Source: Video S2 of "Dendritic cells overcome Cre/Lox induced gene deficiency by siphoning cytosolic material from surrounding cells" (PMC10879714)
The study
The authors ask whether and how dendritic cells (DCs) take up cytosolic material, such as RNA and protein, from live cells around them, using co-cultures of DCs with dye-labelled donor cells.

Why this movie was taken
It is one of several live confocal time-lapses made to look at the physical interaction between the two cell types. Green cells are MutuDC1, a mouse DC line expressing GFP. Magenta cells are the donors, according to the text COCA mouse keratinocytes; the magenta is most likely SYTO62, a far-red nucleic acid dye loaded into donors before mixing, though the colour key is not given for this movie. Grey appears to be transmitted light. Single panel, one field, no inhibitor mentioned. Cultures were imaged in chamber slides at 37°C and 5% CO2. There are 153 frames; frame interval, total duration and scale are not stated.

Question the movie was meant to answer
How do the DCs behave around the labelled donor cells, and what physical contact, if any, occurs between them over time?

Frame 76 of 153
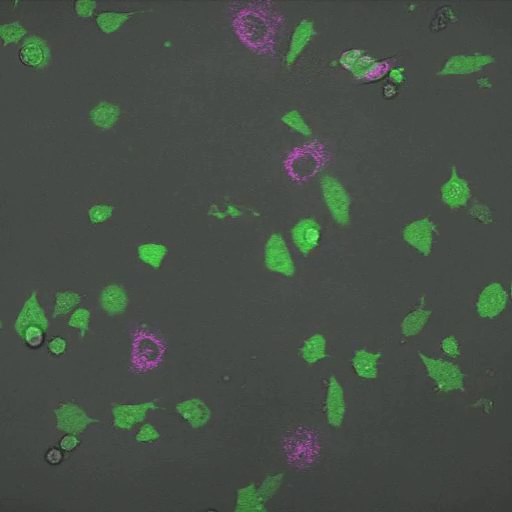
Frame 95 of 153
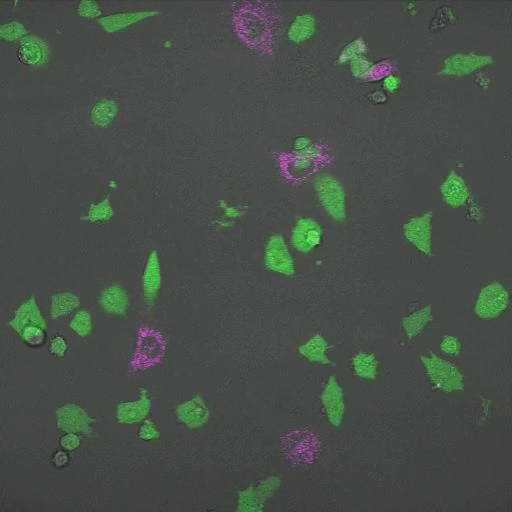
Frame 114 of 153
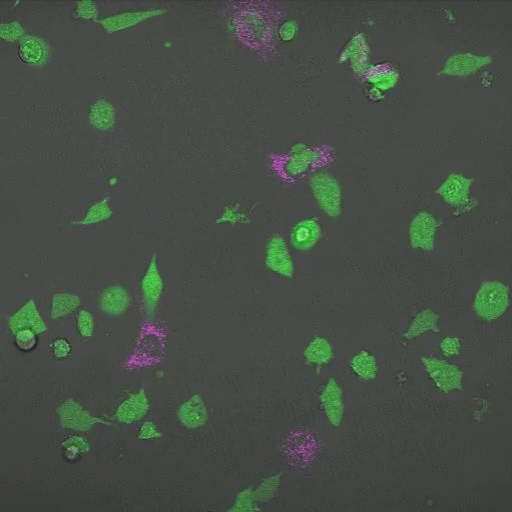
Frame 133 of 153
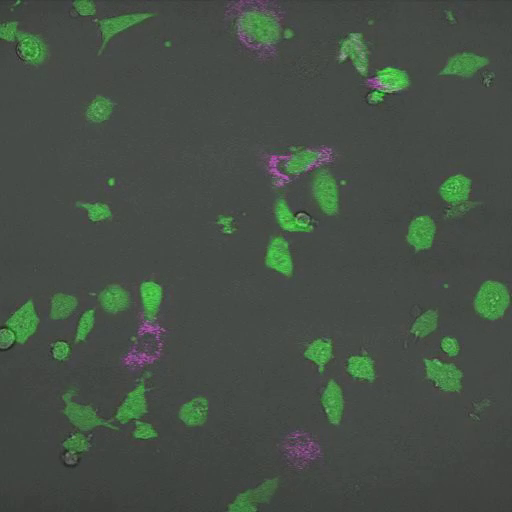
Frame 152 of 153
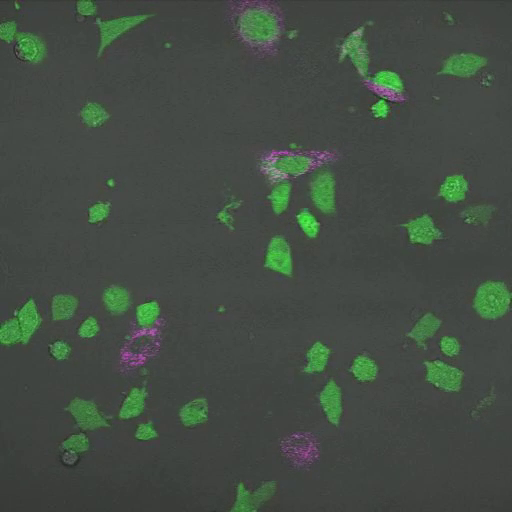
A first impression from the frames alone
Two DCs move almost entirely inside the dye ring of a donor and settle at its nuclear region. Seen: at the central donor a DC contracts to a ball at the rim (frame 79), sends patches inward (83-95), becomes a lobe (100-126) and ends as a smooth oval (131-153) surrounded by dye. At the large upper donor GFP appears in the nuclear region from about frame 100 and becomes a centred oval with a dye halo by frame 131. The same end state is reached in two of two cases. Inference: the DC may be crawling over or under the donor, or may be invading or being enclosed by it, as in cell-in-cell structures. The expected direction was DC engulfing donor material, so a DC ending up within the donor outline would be unexpected.

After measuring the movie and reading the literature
Dendritic cells slide into donor outlines, probably underneath
In three of five labelled skin cells a dendritic cell slid into the cell's outline, and in one of those three it came out on the other side while the donor's dye reappeared, so it probably passed beneath the donor, although depth was never imaged.

No depth was recorded, so 'under', 'over' and 'within' cannot be separated directly: 0 of 3 covered donors has a z-view, and neither of the two named dendritic cells (DCs) left its donor before the record ends. What follows about depth is inference.

The first reader's observation is real. In this field of five dye-loaded donors, DCs cover three, one is only abutted and one is not covered. At the central donor a DC rounds up at the rim, sends in patches that overlap the dye, and becomes an oval over the dye-free nucleus. At the upper donor GFP inside rises from 0 to 46,075 units while the ball outside falls from 44,414 to 2,459, with a dip in the sum around frame 110. The cell has moved almost completely. Drift is at most a pixel and no frames repeat.

The most useful clue is the third covered donor, which the observation left out. A bright DC starts on one side, covers the donor and lies on the other side some 45 frames later. Donor dye drops from 8,218 to 1,611, then reaches 14,914. Displacement from the plane explains this well, although the donor also changes shape. One DC followed in mmc2, ringed by dye, leaves too. In the central donor dye falls to 26% where GFP arrives and to 69% elsewhere in the same cell. A dark-rimmed ball becomes a rimless patch of spread-cell area, as reported for T cells passing under endothelium.

Several results go the other way. Dye loss in the upper donor is not selective (35% against 46%, and 47% in one untouched donor), and over a longer window the central contrast narrows (22% against 48%). GFP over the upper nucleus fades in gradually, which would also suit a cell on top. Neutrophils were rarely seen under the nucleus. I put crawling beneath at 70%, lying on top at 17%, enclosure at 8% and a deep open pocket at 5%. 'Settle' is too strong, since the central DC still drifts.

The paper calls this movie 'Extended interactions' and describes touching and dendrites pressing into the membrane; the passages read, Fig 3 and Fig S3 do not describe whole-cell insertion. Crawling beneath adherent cells is established for T cells and neutrophils, and cell-in-cell for other immune cells. What remains new is the cell pair and the place. Why DCs do this, and whether it feeds RNA uptake, is untested. The practical point is that dye and GFP overlap in one plane may be stacking and not uptake.

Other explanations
DC on top of the donor, about 17%. For: gradual fade-in of GFP in the upper donor; non-selective dye loss there; GFP and dye overlap (white) at central frames 86-92. Against: central dye under GFP falls to 26% against 69% elsewhere; cluster dye falls and returns.
Enclosure or invasion (cell-in-cell), about 8%. For: smooth oval ringed by dye, and 0 of 2 named DCs left. Against: no vacuole or crescent nucleus resolved (resolution may not allow it); the DC takes the area of a spread cell; 1 of 3 DCs here and one in mmc2 left. Not excluded for the two named pairs.
Deep pocket still open to medium, about 5%. Fits 'dendrites pressing into the KC plasma membrane' at whole-cell scale; not separable in one plane.
GFP transfer into the donor nucleus: below 1%, because the outside DC vanishes as the inside signal appears.
Drift, splice or repeated frames: excluded.

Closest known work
NEAREST: PMC5810271 (opened). T cells crawling under endothelium lose the dark DIC rim and gain projected area, confined against glass, with IRM proof of depth. Same: rim loss, spread shape. Different: DCs and isolated keratinocytes, no junction of a monolayer, no depth proof here. Left as new: only the cell pair and the position over the nucleus.
PMC8167051 (opened): neutrophils crawl under endothelial cells around focal adhesions and deform; few were seen under the nucleus, which differs from here.
PMC3610684 (opened): T, B, NK cells and monocytes invade tumour cells as cell-in-cell structures, with time-lapse; the passages read do not show DCs or keratinocytes. This is the rival.
PMC8325834 (opened; keywords returned no passages, so only its abstract was read): leukocyte engulfment by non-tumour and cancer cells.
PMC9647004 (opened): same laboratory's perspective; DC dendrites extend into a keratinocyte; no whole-cell crawling in the passages read.
Searches for DC-keratinocyte cell-in-cell or under-crawling gave no direct match.

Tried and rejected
Drift, duplicate frames, saturation: none that matters. Channel-minimum image to isolate transmitted light: confounded by overlap of GFP and dye. GFP/dye box totals (dye falls 33,612 to 17,790 central, 61,739 to 11,372 upper): GFP biases this dye estimate and neighbours enter the box, so not used. Box dye totals run against a general loss in the central donor (48,909 at frame 76, 51,622 at 150), but the threshold counts other cells in the box, so they decide nothing. Upper-donor selective dye loss: not supported. A faint green halo left of the upper donor (frames 112-122) looked like a second DC; at most 278 units against 46,075 inside. Whether inserted DCs gain dye was not tested.

